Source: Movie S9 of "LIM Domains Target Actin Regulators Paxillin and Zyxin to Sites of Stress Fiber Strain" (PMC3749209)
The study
The authors film living, unperturbed mouse fibroblasts on fibronectin-coated glass by spinning disk confocal microscopy. They study stress fibre strain sites, short regions where a contractile actin bundle spontaneously thins and lengthens, and ask what the LIM-domain adaptor proteins paxillin and zyxin, and parts of them, do there.

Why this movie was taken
It is part of a test of which part of paxillin determines where it goes. Paxillin-null fibroblasts express full-length paxillin-GFP together with PaxLO-mApple, a truncated paxillin containing only the LIM domains. The movie is a narrow greyscale crop. The printed labels read Paxillin (upper) and PaxLO (lower), so it appears to be two stacked strips of the same region, one per protein; this layout is inferred from the labels. Brightness reports the amount of each tagged protein; actin is not listed among the labels. Frames are 10 s apart, and the printed clock runs from 00:00 to 08:20 (min:s). No scale bar is visible.

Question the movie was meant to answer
How are full-length paxillin and the LIM-only fragment distributed over time in this region, and do their distributions change in similar or different ways?

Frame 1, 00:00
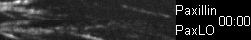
This fibroblast grips fibronectin through integrin-based focal adhesions, where paxillin is a core adaptor, and pulls on them with stress fibres, contractile bundles of actin, myosin II and crosslinkers such as α-actinin. From other work, paxillin's N-terminal LD motifs bind partners such as FAK and vinculin, while its C-terminal LIM domains carry much of the targeting to adhesions. Under its own tension a stress fibre can locally give way, thinning and lengthening, and zyxin is known to gather at such sites and promote repair. The experiment asks whether paxillin's LIM domains alone suffice for its localisation; the paxillin-null background excludes endogenous paxillin, though the two tagged proteins may compete for the same sites.

At the start, both proteins are concentrated in elongated, roughly parallel plaques clustered at one end of the region, most likely focal adhesions aligned with the pull of their fibres. The match is incomplete: paxillin also marks a thin, straight line away from the cluster, with no clear PaxLO counterpart, while PaxLO shows a more beaded trail beyond the plaques and a separate bright streak. The paxillin line could be a slender adhesion or protein on a stress fibre; without an actin label, one frame cannot identify it or establish a strain site.

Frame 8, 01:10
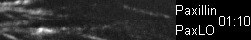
A stress fibre strain site is probably opening at or just inside the inner end of an adhesion, and PaxLO is gathering there. PaxLO stays nearly steady until about 00:50, then rises sharply over the next 20 s into two adjoining bright patches. The beads of PaxLO farther along the fibre creep inward before this and speed up with it, and the separate PaxLO streak beside them starts inward at the same moment, as expected if the segment between them and the adhesion is lengthening. Without actin, that remains an inference; local adhesion reinforcement is the main alternative.

Full-length paxillin responds too: over the same patch its signal roughly doubles by 01:10 and the matching plaque extends inward, though it looks modest beside PaxLO. The LIM domains alone can therefore accumulate here. In other work, paxillin-family LIM domains gather at strain sites, and LIM domains of several families bind directly to stressed actin filaments (PMC12157626); such binding could explain the abrupt onset.

As PaxLO surges here, it falls by about a third in the plaque just outward. The adhesion may be losing tension as its fibre yields, or PaxLO may be drawn from it. The distant paxillin line stays fixed while the beads move, favouring a substrate-anchored adhesion.

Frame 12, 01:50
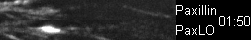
The stress fibre is probably still yielding beside the adhesion, with PaxLO loading onto the lengthening segment. The two PaxLO patches merge into one intense patch by 01:20, which then grows and advances steadily inward, while its rear edge hardly moves and neighbouring plaques stay put. The PaxLO beads beyond travel inward with nearly constant spacing, and the streak beside them keeps pace, so that stretch of cytoskeleton seems to be pulled along as a unit while extension is concentrated near the adhesion. This favours a strain site over reinforcement of a fixed adhesion or sliding of a whole one, although neither is excluded without actin.

Full-length paxillin now accumulates clearly: over the patch its signal more than doubles again, to about four times its starting value, trailing PaxLO by only a frame or two, and its inner end advances with PaxLO's. The whole protein therefore reaches the site too. Measured against its own plaques it is less enriched: PaxLO far outshines its plaques, whereas paxillin stays dimmer than its brightest ones. Its N-terminal half may hold it at adhesions, but competition or unequal expression could contribute. PaxLO's patch saturates the display, hiding any further rise at its core.

PaxLO in the plaque just outward keeps falling, to little more than half its starting level, as expected if that adhesion is being unloaded.

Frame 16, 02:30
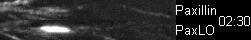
The stress fibre probably continues to stretch between an anchored outer end and an inward-moving body, and PaxLO keeps filling the lengthening segment. The PaxLO patch holds its outer edge nearly still while its inner end advances, making its bright core roughly half as long again in 40 s. The beads beyond move inward by about the same distance, keeping nearly the same spacing and gap to the patch. A whole adhesion sliding inward would carry its rear edge along, so that alternative weakens further, although one-ended adhesion growth remains possible without actin. Because the saturated area expands instead of dimming as it lengthens, more PaxLO is probably still arriving.

Full-length paxillin extends inward with the same front, and its total on the segment grows by nearly half, so it too is still arriving, though it remains much dimmer than PaxLO. It also marks a dim spot just beyond, which travels inward with the nearest PaxLO bead. The two proteins therefore share this moving structure and differ mainly in enrichment.

The distant paxillin line keeps its far end in place, but the stretch facing the adhesion cluster fades by about half, leaving a small isolated spot at its old tip. It may be an adhesion that has begun to disassemble from that end.

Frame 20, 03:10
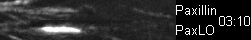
The stress fibre probably keeps yielding at a steady rate, with no sign yet that repair has stopped it. The PaxLO patch lengthens by about another third, almost entirely by advance of its inner end, while its outer end stays nearly still. The nearest PaxLO bead moves inward almost as far, so the fibre beyond still seems to be drawn away as the segment behind it stretches. The row of beads has also closed up by roughly a tenth since the start, suggesting that the fibre beyond shortens, perhaps by myosin contraction, as the weak segment gives. The inner part of the patch is now slimmer and tapered, as expected of a thinning bundle, although display saturation makes its width an unreliable measure of fibre thickness. PaxLO still fills the whole extended segment, so recruitment probably keeps pace with stretching.

Full-length paxillin's strand lengthens alongside, with its dim spot moving inward ahead of it, and its total on the segment rises by about another fifth. The whole protein thus follows the same geometry and is also still being recruited, at a much lower level than PaxLO.

The distant paxillin line has shortened: its end facing the cluster has receded by about a quarter of the line's length while the far end holds, as in disassembly from one end.

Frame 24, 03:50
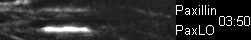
The stress fibre probably goes on yielding, with no clear arrest. The PaxLO-filled segment lengthens by about another sixth, a smaller fraction than before largely because it started longer: its inner end advances about as far as in the previous 40 s. Its outer end hardly moves. The nearest PaxLO bead, now fading, travels inward about as far as that end, so the fibre beyond still seems to be drawn away. The PaxLO streak beside the fibre, now dim, has drifted the same way since the site opened, suggesting that neighbouring actin is coupled to the moving fibre.

PaxLO still saturates most of the longer segment, so recruitment probably keeps pace with extension. A narrow dip near the inner end at 03:40 has largely filled by 03:50, too brief to read as a break.

Full-length paxillin's strand extends inward by a similar distance and looks slimmer and more even. Its total reaches its highest level at about 03:30 to 03:50, several times that at the start, while the part nearest the adhesion is already dimming. The whole protein therefore builds up over the same minutes as PaxLO, though less intensely. Its distant line stays short, with little further retreat.

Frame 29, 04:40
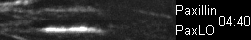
The stress fibre probably keeps yielding only a little more slowly, but PaxLO no longer fills the extended segment evenly. Its inner end advances enough to lengthen the segment by roughly another fifth in 50 s, while its outer end stays nearly fixed. The newest inner portion is dimmer, falling clearly below saturation by 04:40, and the middle of the segment also thins and dims. PaxLO's total stops rising at about 04:00 and then slips slightly, so recruitment now lags behind extension and some PaxLO may be starting to leave.

A thick part of the PaxLO segment itself moves inward, away from the outer end. This suggests that already-labelled material is being carried along as the fibre stretches, and further weakens the alternative of adhesion growth at the tip alone.

Full-length paxillin extends inward over a similar distance, becoming fainter and more diffuse, with a weak middle near PaxLO's. Its total falls by about a seventh, so its build-up too has passed its peak at much the same time. The distant paxillin line recedes a little further at the end facing the cluster, while its far end holds.

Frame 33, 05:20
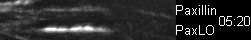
The stress fibre probably keeps yielding, but more slowly: the PaxLO segment lengthens by only about a tenth, and its inner end advances more slowly than in the previous interval. Its outer end and the dim notch near its middle barely move. The thick inner patch lengthens and its brightest point shifts inward, while the dimmer tail beyond advances with little change in length. Most stretch therefore seems to lie within the inner patch, with the tail largely carried along. This could mark the start of stabilisation, but it is not arrest.

PaxLO does not fill in the tail or notch, and the bright outer half becomes slimmer, with its own dimmer stretch by 05:20. PaxLO is probably being diluted or beginning to leave there; its supply no longer clearly matches extension.

Full-length paxillin extends with the same inner front, shows a weak middle at the same place, and dims slightly along with PaxLO. The two proteins thus share the segment's internal pattern and are now declining together. The distant paxillin line is shorter and fainter, its far end still anchored.

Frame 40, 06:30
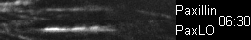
The stress fibre is probably still yielding, but more slowly: the PaxLO segment lengthens by only about 5% in 70 s, while its outer end stays nearly fixed. Stretch is now clearest inside the former inner patch. From 05:30, its bright inner knot separates from the material behind it and moves inward, leaving a dimmer, widening gap bridged by continuous weak PaxLO. The tail beyond the knot keeps roughly its length, so it is probably carried along.

PaxLO does not refill this gap, and the knot itself shrinks and falls below saturation by 06:20–06:30. PaxLO on the whole segment drops by about a fifth, a minimum because its brightest parts still saturate, whereas the adhesion plaques fade only about half as much. Bleaching alone is therefore an unlikely cause, and because the total falls, stretching alone cannot explain it: some PaxLO is probably leaving. Falling strain on actin as the fibre stabilises is a plausible reason for release, but is not shown here.

Full-length paxillin keeps its weak middle and a slightly longer inner strand, and its total also drops by about a fifth, so both proteins leave at a similar relative pace. Its shortened distant line continues to fade.

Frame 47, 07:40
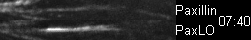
The stress fibre has probably almost stopped yielding. The PaxLO segment lengthens by only about 3% over 70 s, mostly before 07:00, and then its inner tip barely creeps on. Its outer end shifts only slightly inward. This is the clearest sign of stabilisation so far, though repair, lower tension or a new mechanical balance could each explain it without an actin label.

Inside the segment, PaxLO becomes more even. The gap behind the inner knot is largely levelled from 06:40 onward, mainly because the knot dims, with only a slight brightening of the gap itself. Redistribution along the bundle may contribute, but PaxLO on the whole segment falls by about another sixth, so net release is the stronger trend. It remains strongest in the outer part, so slowing has not yet brought complete release.

Full-length paxillin keeps the same strand, with its inner part more diffuse, and its total falls by more than a quarter. Both proteins thus go on leaving as extension stops. Its distant line stays short and dim. A neighbouring adhesion, marked by both proteins, extends or slides inward slowly, so this part of the cell edge is still being remodelled.

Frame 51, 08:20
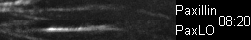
The stress fibre has probably reached a mechanical balance: the PaxLO segment holds its length to within about 2% over these 40 s, with its outer end nearly fixed and its inner tip shifting only within frame-to-frame flicker. PaxLO dims by about a tenth, and its brightest outer core shortens. With length now constant, stretching can no longer easily explain this, so slow net release is more likely, as expected if strain on the actin is falling. The change is small, though, and some bleaching may contribute. Much PaxLO remains, so recovery is incomplete when the movie ends.

Full-length paxillin keeps its faint matching strand with little further change, still well above its starting level over the territory the segment gained. Its distant line remains short and dim.

Overall, both proteins share the adhesions and the extending segment, accumulate there within seconds of each other and decline over the same minutes. The LIM domains therefore suffice for recruitment. PaxLO is the more strongly enriched relative to its adhesions; the N-terminal half may favour adhesions, but unequal expression and competition between the two proteins remain alternatives, and actin strain itself is still inferred.

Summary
The fibroblast grips fibronectin through focal adhesions and pulls on them with stress fibres. Paxillin and PaxLO begin together in adhesion plaques (00:00). PaxLO then surges at the inner end of one adhesion between about 00:50 and 01:10, probably because the attached stress fibre starts to give way there, and full-length paxillin follows within a frame or two. Meanwhile PaxLO falls in the plaque just outward, to little more than half by 01:50, as if that adhesion were unloaded. The PaxLO-filled segment keeps a nearly fixed outer end while its inner end moves inward (02:30, 03:50). PaxLO beads farther along the fibre are drawn inward and close up slightly, so stretch seems concentrated in this segment while the fibre beyond shortens. Both proteins peak on the segment at about 03:30 to 04:10, then decline. From about 04:40, PaxLO no longer fills it evenly. Extension slows by 05:20, and a gap behind an inner knot widens until 06:30, then levels out, mainly as the knot fades. Length nearly stabilises after 07:00, at about twice its 02:30 value. By 08:20, both proteins have dimmed but persist. LIM-domain binding to strained actin, known from other work (PMC12157626), could explain this, but actin, tension and repair were not observed.

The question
Both proteins begin in adhesions and later mark the same extending segment, with matching inner fronts and internal pattern (03:50, 05:20, 06:30). They change in similar ways: they rise nearly together, peak within about half a minute of each other and fall by similar fractions. The fragment therefore needs none of paxillin's N-terminal half to localise there. They differ in degree: PaxLO becomes far brighter than its own plaques, whereas paxillin at the site stays dimmer than its brightest plaques. Over its own starting level at the site, however, paxillin also rises several-fold.

The movie answers the distribution question clearly in position and timing, but only partly in relative enrichment: PaxLO saturation, unequal expression and competition could affect the difference. In a companion movie of this study (S10), full-length paxillin itself surges to saturation while the LIM-deleted PaxNT shows no visible response, so the whole protein is not intrinsically weak. This is one event, without an actin label.

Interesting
1. PaxLO is enriched more than full-length paxillin relative to adhesions. The N-terminal half may hold paxillin in adhesions. However, in rat fibroblasts with mechanically damaged fibres, the LIM-only half accumulated less and more slowly than the whole protein (PMC3711034), so competition or expression may explain the excess here. Moderately sure of the difference, unsure of the cause. Test: express each construct alone at matched levels, swap fluorophores, and add LD-motif deletions.

2. PaxLO leaves the plaque behind the site just as it floods the strained segment (00:50 to 02:00), then levels off there, unlike steady bleaching. The adhesion may lose tension as its fibre yields, or a shared pool may be redistributed. Fairly sure of the loss, unsure of the cause. Test: traction measurement with PaxLO photoactivated in that plaque, and actin, α-actinin and zyxin imaged together.

3. The distant paxillin line loses about a third of its length from the end facing the adhesion cluster, mostly between 02:00 and 03:20, while its far end stays put. It may be a slender adhesion disassembling from one end, perhaps as nearby tension changes. Moderately sure of the shortening; focus drift or bleaching could contribute. Test: TIRF imaging with an integrin marker and traction measurement.

